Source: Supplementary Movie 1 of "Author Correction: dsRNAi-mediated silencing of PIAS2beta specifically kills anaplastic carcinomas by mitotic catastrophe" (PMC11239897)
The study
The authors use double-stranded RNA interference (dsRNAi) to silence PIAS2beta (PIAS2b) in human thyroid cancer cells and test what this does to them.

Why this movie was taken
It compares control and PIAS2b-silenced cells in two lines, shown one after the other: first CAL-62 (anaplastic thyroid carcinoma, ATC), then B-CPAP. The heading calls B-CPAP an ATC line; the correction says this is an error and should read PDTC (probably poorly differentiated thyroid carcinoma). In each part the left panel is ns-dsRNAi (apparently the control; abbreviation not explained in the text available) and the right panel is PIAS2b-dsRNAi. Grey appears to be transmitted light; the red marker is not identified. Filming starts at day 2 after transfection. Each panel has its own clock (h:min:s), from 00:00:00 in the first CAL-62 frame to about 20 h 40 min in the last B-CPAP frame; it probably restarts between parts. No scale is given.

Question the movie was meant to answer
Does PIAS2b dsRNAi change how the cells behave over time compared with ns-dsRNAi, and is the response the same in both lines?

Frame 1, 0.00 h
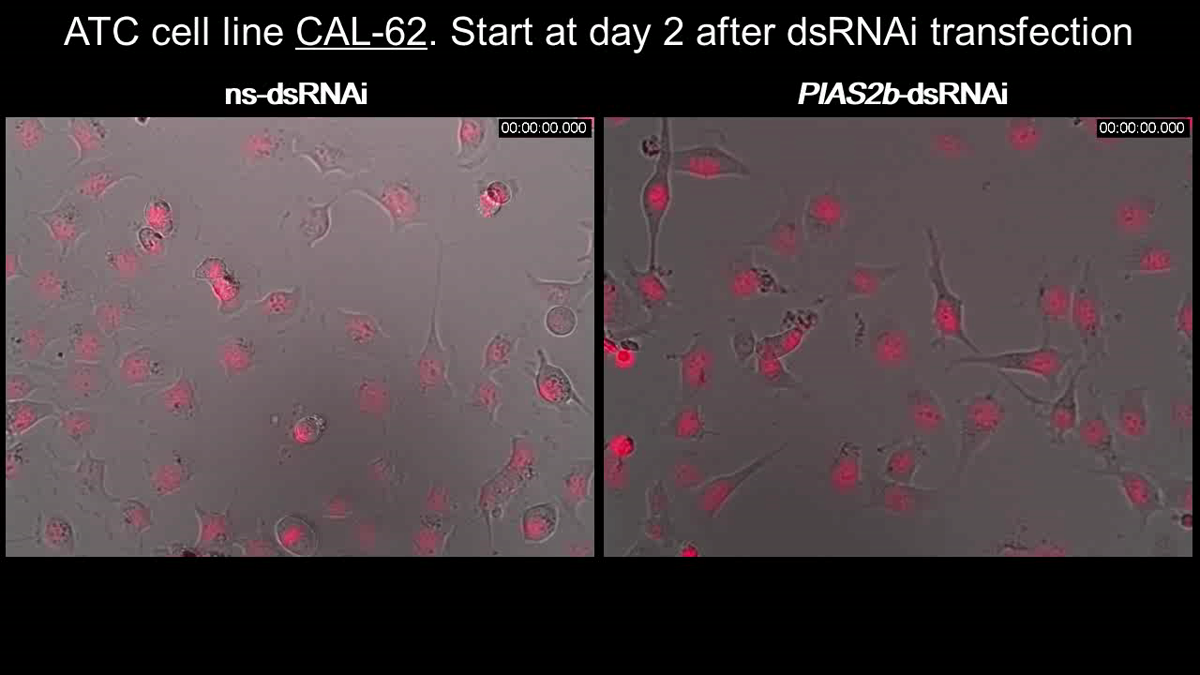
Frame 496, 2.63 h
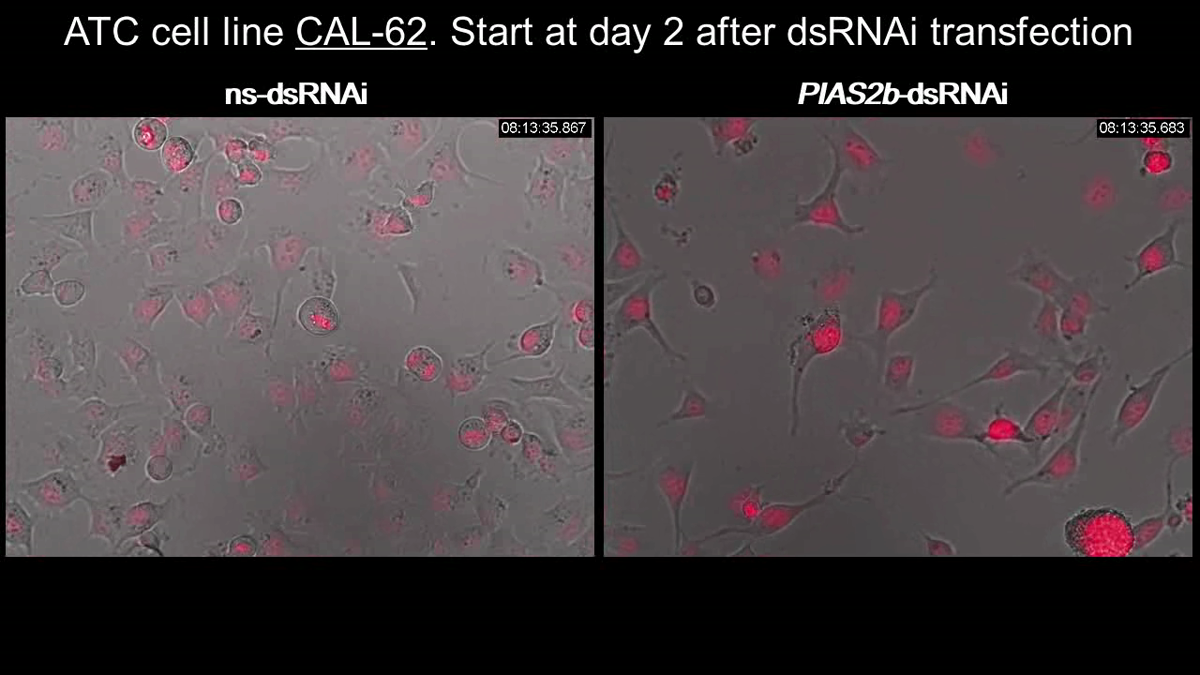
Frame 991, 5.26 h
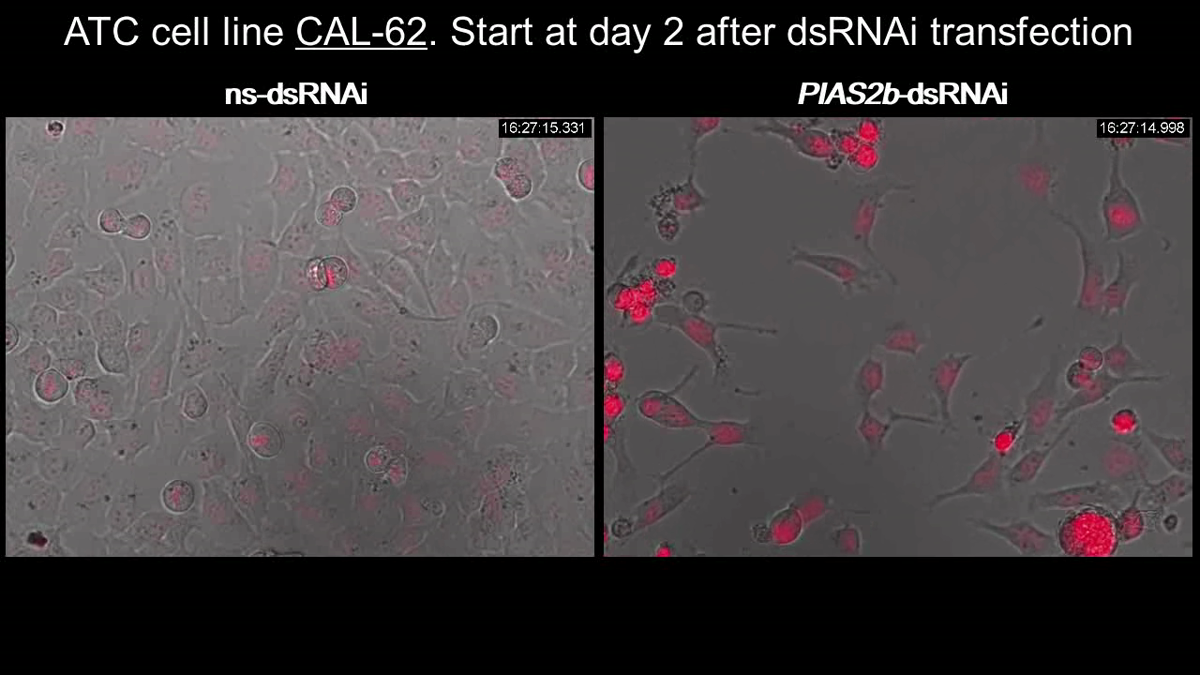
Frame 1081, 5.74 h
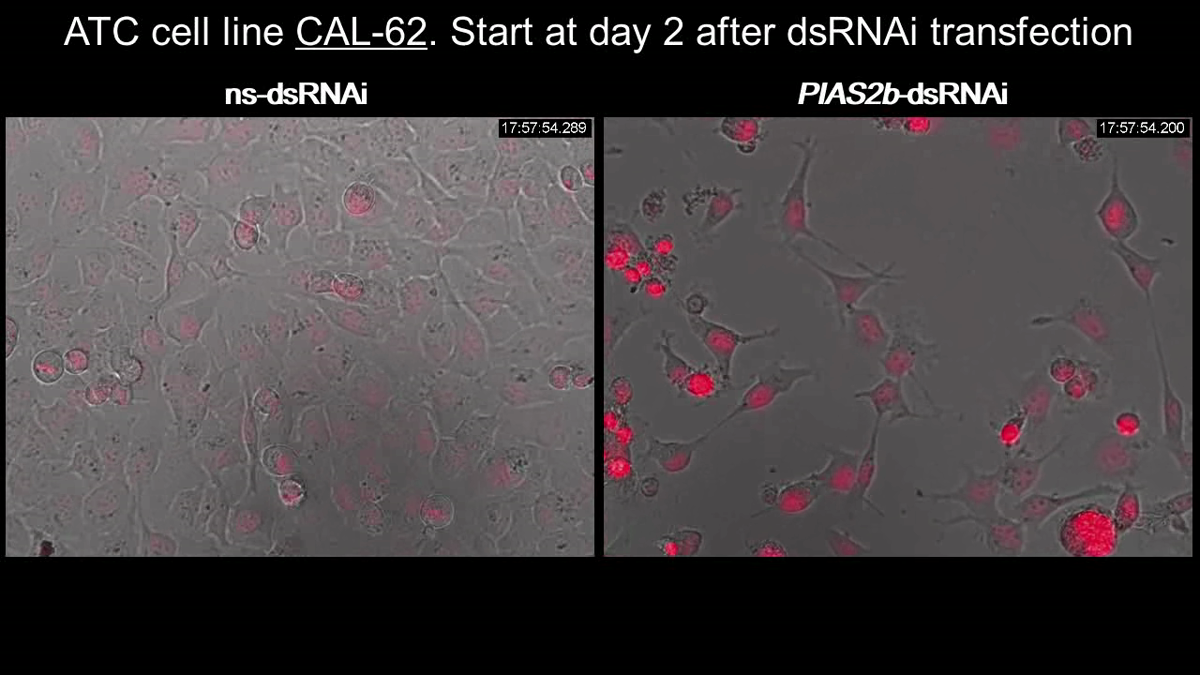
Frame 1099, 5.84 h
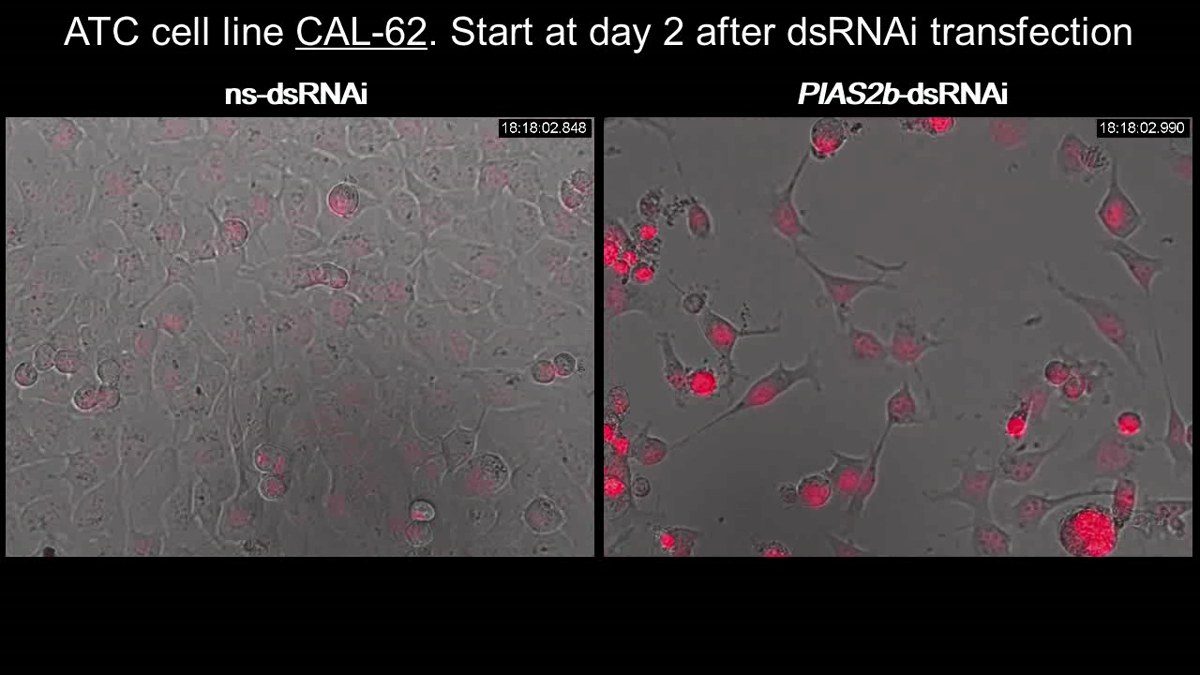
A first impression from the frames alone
The first silenced CAL-62 deaths start from spread, interphase-looking cells. Seen (Notes 1-2): within about the first 80 min, two silenced cells pull in their processes, bleb and become compact, brightly marked bodies without a plate or furrow. A further attached cell collapses within about 20 min near 9 h 54 min. Known: in mitotic catastrophe, death usually follows abnormal mitosis, sometimes hours later in interphase. Inference: loss of PIAS2b may trigger a death programme that needs no mitosis. Alternatively, these cells failed mitosis before filming began at day 2. The movie cannot exclude that, so the order of damage and death is the key open point.

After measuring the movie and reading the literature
Some silenced thyroid cancer cells die without visible mitosis
In one film of PIAS2b-silenced CAL-62 thyroid cancer cells, 6 of 19 deaths whose start could be read were clear collapses straight from a flat, spread shape, two of them after more than 7 hours with no division, while other cells died after rounding or after a visible division; whether an earlier faulty division caused the first kind cannot be told.

What decides the cause could not be tested: there is no cell-cycle marker, no filming before day 2, no rescue, no second CAL-62 film, and no figure or supplement could be opened.

The first reader's observation stands. A spindle-shaped silenced cell becomes a blebbing body between the first two images, a second spread cell collapses within the first hour, and the attached cell near 9 h 54 min does the same. I scored 19 deaths with a readable start, by eye and unblinded. Six are clear collapses from a spread shape and five more are probable. Four cells rounded or became compact first without a visible plate. Three died after a division in the film. One is unclear.

Only four of the spread-cell deaths have a useful history: 7.3, 8.5, about 5 and about 4 hours without division. In the 8.5-hour cell the nuclear dye dimmed, then doubled in the same image in which the nucleus shrank. Two others condensed slightly and slowly beforehand, and the very first cell was already bright at the start, which counts against a uniformly sudden event. A prophase shorter than ten minutes would be missed.

Silenced cells can divide normally: two examined closely made a plate and separated within about 30-50 minutes of rounding. Others go wrong. Two sisters blebbed together an hour after dividing. In another cell the furrow regressed; it re-attached and, with probable identity, blebbed four to five hours later. That last case shows how a failed division can later look like death of an attached cell. It is the main reason I now rank delayed post-mitotic death (about 50%) above death independent of mitosis (about 25%).

The paper says that over 75% of treated anaplastic cells arrested at prophase and died. Long prophase arrest does not fit the 8.5-hour cell. Dying nuclei are also as bright as plate-stage ones, so brightness alone is an unsafe mark of mitosis. Whether that touched the published score is unknown. SiR-DNA at this dose can itself damage DNA under light.

Death rates were not compared with control because the red scaling differs. Interphase death beside mitotic death is known for other treatments. What remains new is narrow: in one film, some PIAS2b-silenced CAL-62 cells die from a spread shape hours from any visible division. Filming from transfection with a FUCCI reporter, and repeating in G1-arrested cells with rescue, would settle the cause.

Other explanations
1) Delayed death after a faulty mitosis before day 2 (about 50%). For: furrow-regression death, sister deaths, a giant cell; post-mitotic death lagged 18.5 h on average in taxol-treated RKO cells (PMC5008013). Against: D and E show one nucleus; area is too rough to test ploidy.
2) Death independent of mitosis (about 25%). For: D, E, F, G histories. Against: none of them was seen from birth.
3) Prophase arrest then death, the paper's reading (about 10% for D-F, about 35% for A). For: prophase cells are flat, a phase under 10 min could be missed, D and F condense a little. Against: E dims before collapse.
4) SiR-DNA or light damage (about 10% as main cause). For: 0.1 uM dye; 100 nM causes anaphase bridges under 640 nm light (PMC10509460), lower than 1 uM gives G2 arrest (PMC5962532). Against: control in the same movie filled its field. It could also explain the furrow regression.
5) dsRNA or off-target toxicity (about 5%). For: dsRNA can trigger apoptosis (PMC4770765, abstract only). Against: control is dsRNA too; paper reports two sequences and replacement constructs.
6) Artefact (under 3%): shape and dye change together and persist for hours.

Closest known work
Nearest opened: PMC4260758 (passages), centrosome-declustering drugs cause interphase death and catastrophic mitosis. Same: two routes side by side. Different: drugs, other cells. New here: only that spread-cell collapses occur in one film of PIAS2b-silenced CAL-62. PMC11094195 (passages): same experiment, deaths attributed to prophase arrest. PMC5008013 (passages): death in mitosis and post-mitotic death after slippage; could fully account for these cells in kind. PMC3154265 (passages): caspase-independent mitotic catastrophe with about 12.5 h visible arrest; these collapses lack that. PMC5962532 and PMC10509460 (passages): SiR-DNA damage. PMC11735404 and PMC3440438: abstracts only. Searches found no report of interphase death after PIAS2b loss.

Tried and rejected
Comparing death counts between panels by red brightness: a fixed threshold finds zero control objects, but control nuclear signal falls 27.5 to 7.6 while silenced stays 43-47; with scaled thresholds control even has more long bright tracks at some settings (44 against 16 lasting 12 frames at factor 3; 3 against 8 lasting 30), mostly mitoses where inspected. No rate claim is made. D as a daughter of the nearby u4-u8 division: rejected, D is present at u0. Nuclear area as ploidy: too defocused. Automatic tracks of cell G and division C failed.

